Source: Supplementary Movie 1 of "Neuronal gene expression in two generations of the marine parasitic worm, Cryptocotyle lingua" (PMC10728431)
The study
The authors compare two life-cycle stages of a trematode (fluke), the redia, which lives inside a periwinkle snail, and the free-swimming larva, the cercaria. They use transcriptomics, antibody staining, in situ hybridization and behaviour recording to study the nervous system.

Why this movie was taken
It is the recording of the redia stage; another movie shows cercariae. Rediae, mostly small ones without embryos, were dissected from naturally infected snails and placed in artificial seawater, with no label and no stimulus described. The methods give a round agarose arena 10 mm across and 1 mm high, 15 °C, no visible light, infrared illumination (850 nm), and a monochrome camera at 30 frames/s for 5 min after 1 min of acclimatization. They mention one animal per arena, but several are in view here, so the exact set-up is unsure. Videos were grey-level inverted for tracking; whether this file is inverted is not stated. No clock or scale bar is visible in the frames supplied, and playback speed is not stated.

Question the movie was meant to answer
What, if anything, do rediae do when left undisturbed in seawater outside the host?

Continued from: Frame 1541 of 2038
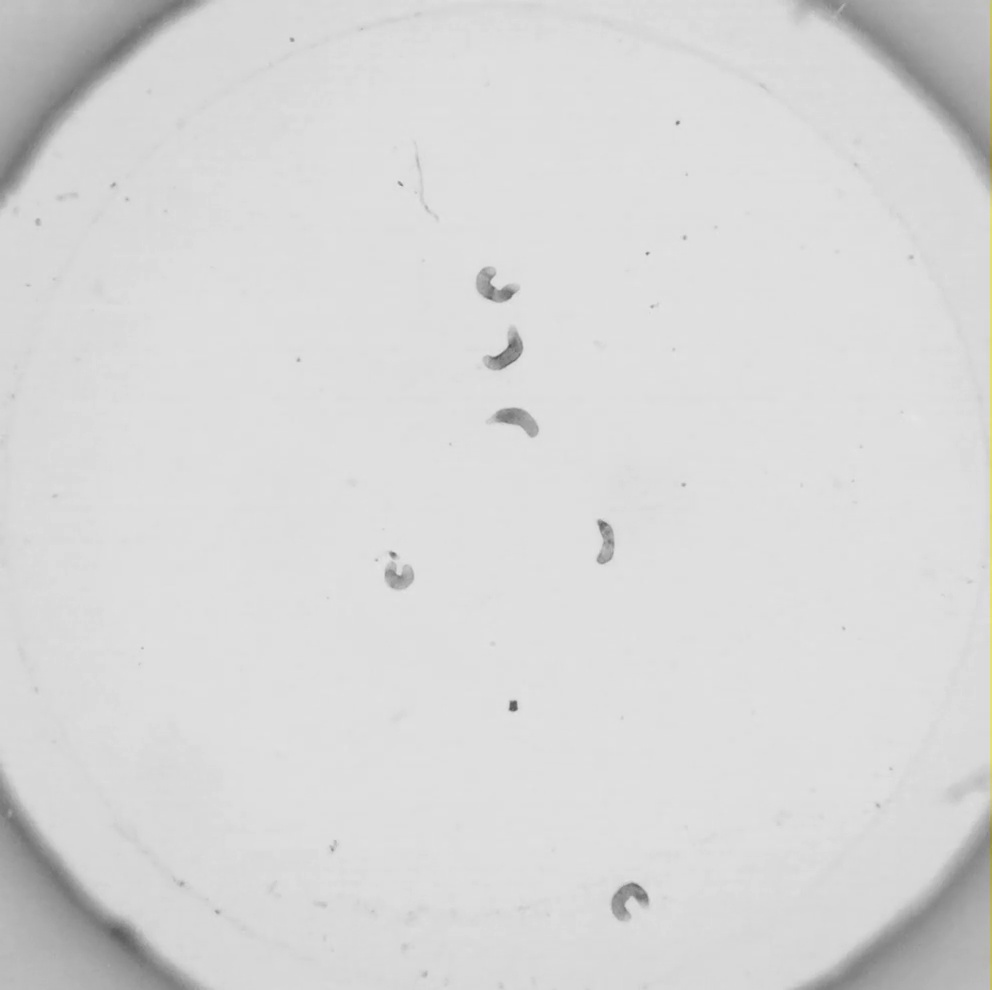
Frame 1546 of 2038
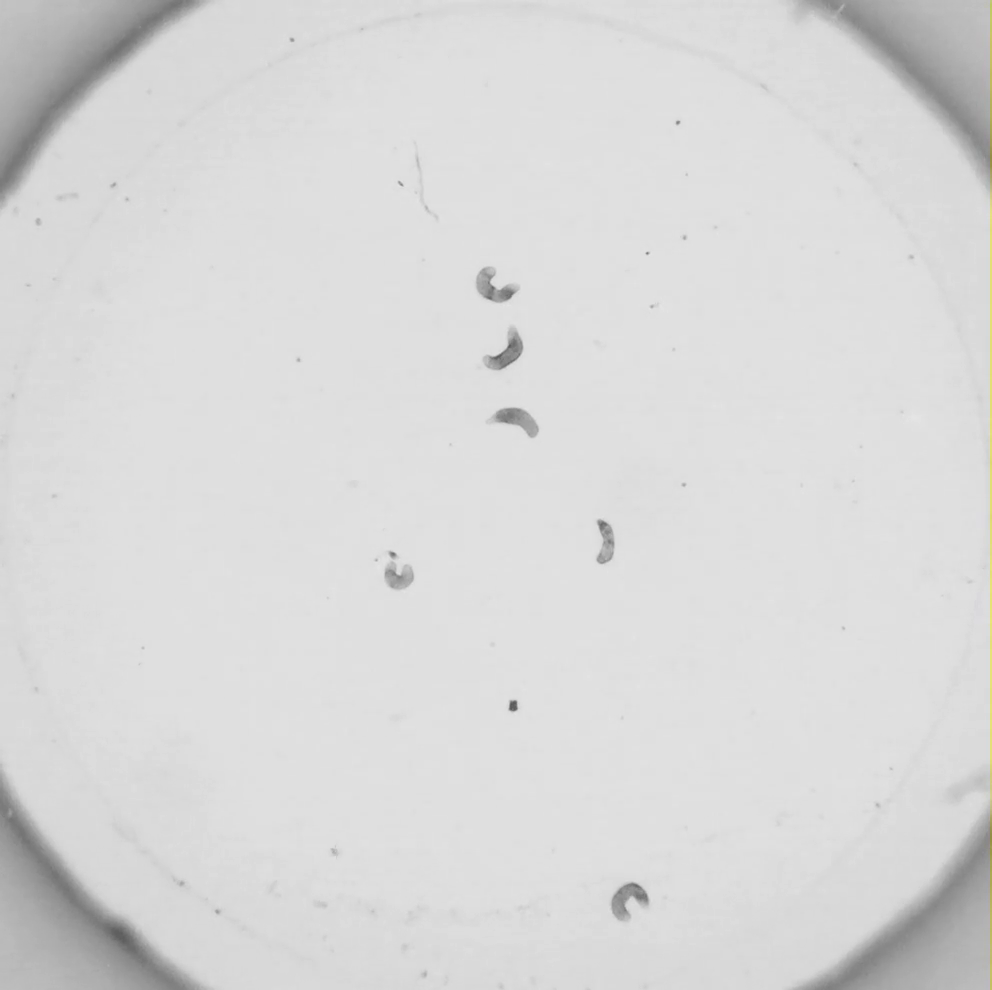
The rediae stay quiescent: all six keep their place and bend, and the tightly curled animal's gap is unchanged. Five frames cover about a sixth of a second at 30 frames/s, or about 0.7 seconds if the file compresses the full recording. That excludes only a brisk twitch and says nothing new about whether the body-wall muscles are relaxed or holding tone. The tailed body at the mouth of the curled redia's gap does not move in, so there is still no sign of pharyngeal suction.

The small swimmer near the arena edge goes from an elongated, two-part outline to a compact one within the first two frames, then stays compact. Its centre shifts by less than a tenth of a redia's length, and part of that may come from the outline change itself. Such quick reshaping while nearby specks hold still fits a larva folding or swinging its tail.

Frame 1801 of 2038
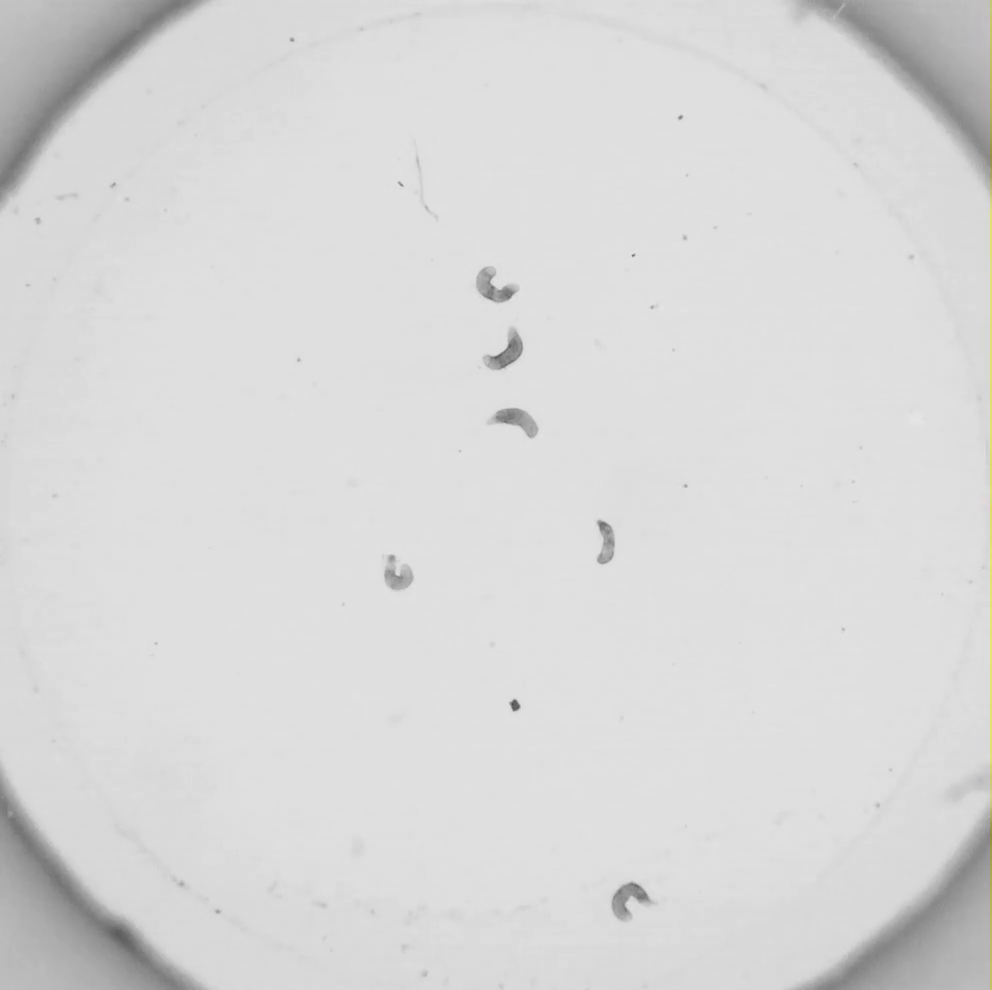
The edge redia makes the clearest redial movement so far. Late in this stretch (8.5 seconds at 30 frames/s, or about 38 if the file compresses the full recording) its blunt pale end swings outward, narrows and draws out into a thin, pale process about an eighth of the body's length. This takes roughly 60 frames, some 2 to 9 seconds, and the process stays out. In muscular sacs generally, circular muscle squeezing a fluid-filled end makes it longer and thinner, so an anterior probing extension is probable, although a released strand of mucus or tissue could look similar. The other five keep their place and general bend.

The tailed body at the tightly curled redia swings its tail, moves to the end of one arm and settles against it, where the two can no longer be clearly separated. It may be touching the arm or merely overlapping it; nothing shows it being held or swallowed.

The small swimmer near the arena edge creeps along and inward by about half a redia's length, still changing outline, and finally becomes faint, probably leaving focus.

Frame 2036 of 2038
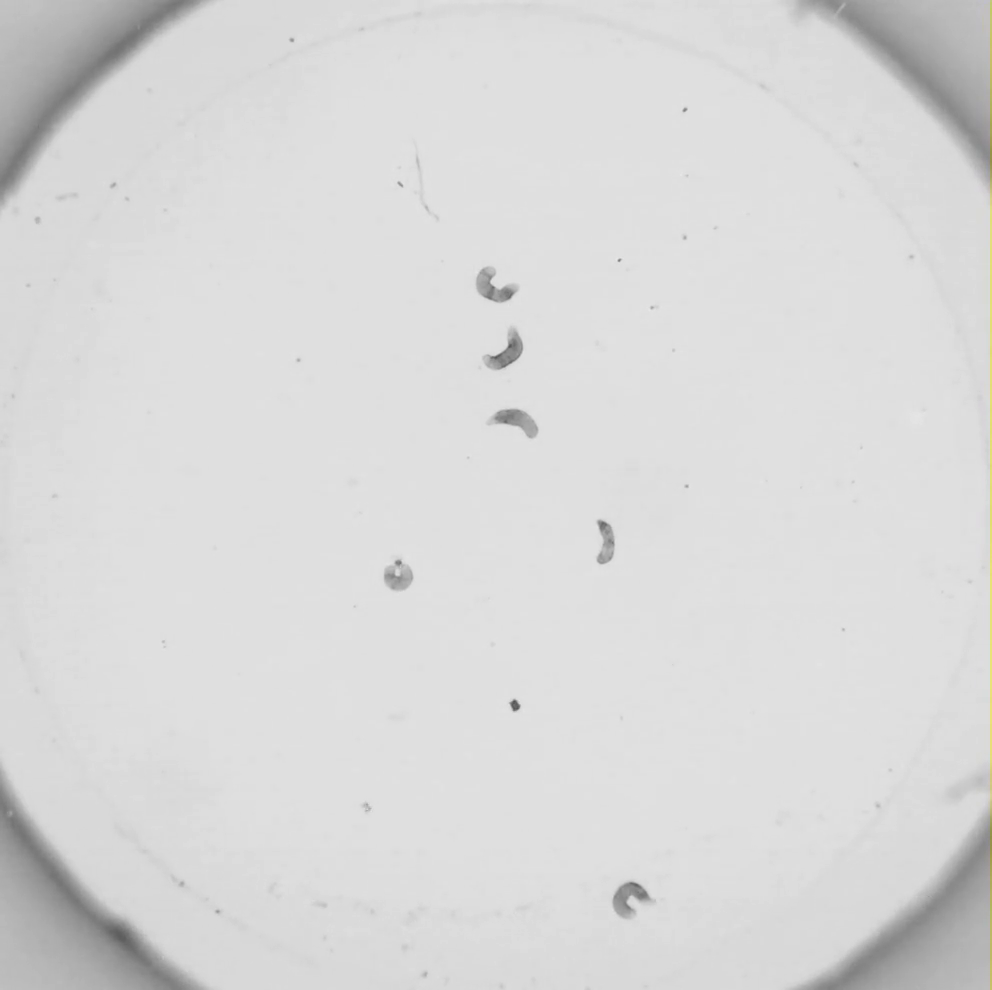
The edge redia goes on moving slowly while the others rest. Over these 7.8 seconds at 30 frames/s (about 35 if the file compresses the full recording) its opposite, broader end curls inward and the gap between its arms narrows by about a fifth, while the thin pale process at the other end stays out. Inert marks and the other animals do not shift with it, so slow shortening of longitudinal muscle along the inner side is probable. None of the six crawls or turns away.

The tailed body at the tightly curled redia comes away from its arm, slides sideways and settles across the mouth of the gap, closing the outline into an apparent ring. It keeps its size and stays outside, so nothing shows suction or feeding.

The small swimmer near the arena edge sharpens again, keeps changing outline almost in place, then travels inward by nearly a redia's length, outpacing nearby specks.

Across the movie, undisturbed rediae show no locomotion, but they are not motionless; whether their held bends need muscle tone remains unresolved.

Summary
In flukes generally, a redia is a muscular sac: circular and longitudinal muscles act against its fluid-filled body cavity, and nerves coordinate this body wall and the pharynx. That suits bending and probing in host tissue rather than swimming. Here six rediae removed from their snails never leave their places: about 68 s at 30 frames/s, or about 300 s if the file compresses the full recording. They are not motionless. The edge animal draws out a thin pale process around frames 1741 to 1801, and then curls its other end inward, narrowing its gap by about a fifth by frame 2036. The second redia bends slowly through most of the movie, its long axis shortening by about 6%. The third lengthens its end-to-end span by about 9%, and the uppermost draws its ends together by about frame 500 and then partly relaxes. The redia nearest the centre of the right-hand side keeps its shape, and turns about five degrees only when the whole dish shifts, between about frames 1345 and 1500.

Two small tailed bodies share the arena and are probably cercariae. One lies beside the tightly curled redia, turning in brief bouts and ending across its gap; the other, near the arena edge, moves almost continuously. Nothing shows pharyngeal suction or feeding.

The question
Left undisturbed in seawater, these rediae do not crawl or swim, but they change posture slowly. The answer on locomotion is clear: all six end where they began, apart from small shifts that accompany the nudge of the dish. The clearest active-looking behaviour is the edge animal's tip extension followed by curling. The gradual changes in the second, third and uppermost animals are real changes of outline, because the right-hand redia and the arena marks do not share them, but whether they come from contraction or passive relaxation is not shown. The movie cannot say whether nerves are active, whether the pharynx pumps, or whether this low activity is normal rather than an effect of dissection, cold or lost host cues. In several other trematodes, small rediae are the more mobile ones and large reproductive rediae are mostly immobile (PMC6320615), so the low mobility here need not hold for all rediae of a colony.

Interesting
First, the edge redia extends its pale end within roughly 2 to 9 s, then curls over the remaining 8 to 35 s. Circular-muscle squeezing followed by longitudinal shortening would explain it. Confidence is high for the shape change and moderate for the cause, because a released strand of mucus or tissue could resemble the process. Higher magnification to find the mouth and pharynx, and muscle-relaxant treatment, would test it.

Second, all six keep their general bends while adjusting them by a few per cent. This could be sustained tone or passive body-wall mechanics. I am confident of the persistence, not of the mechanism. Relaxants, gentle straightening to watch for recoil, and comparison with rediae inside freshly opened snail tissue would separate these; viability stains and touch tests would exclude damage.

Third, the body beside the curled redia matches resting cercariae of the companion recording in body size, and has a thin tail that swings between long rests; cercariae of this species are known to swim intermittently (PMC4890892). The edge swimmer reshapes continually and once darts more than a redia's length within about four frames. Confidence that both are alive is high, and that they are cercariae moderate, since one has a shorter, thinner tail and the other is paler. Released or immature larvae from the same snail are likely sources; closer imaging for eyespots and tail fins, or sequencing, would settle it. If they are cercariae, one arena would show the contrast the study is about, with tailed larvae moving among nearly sedentary rediae.

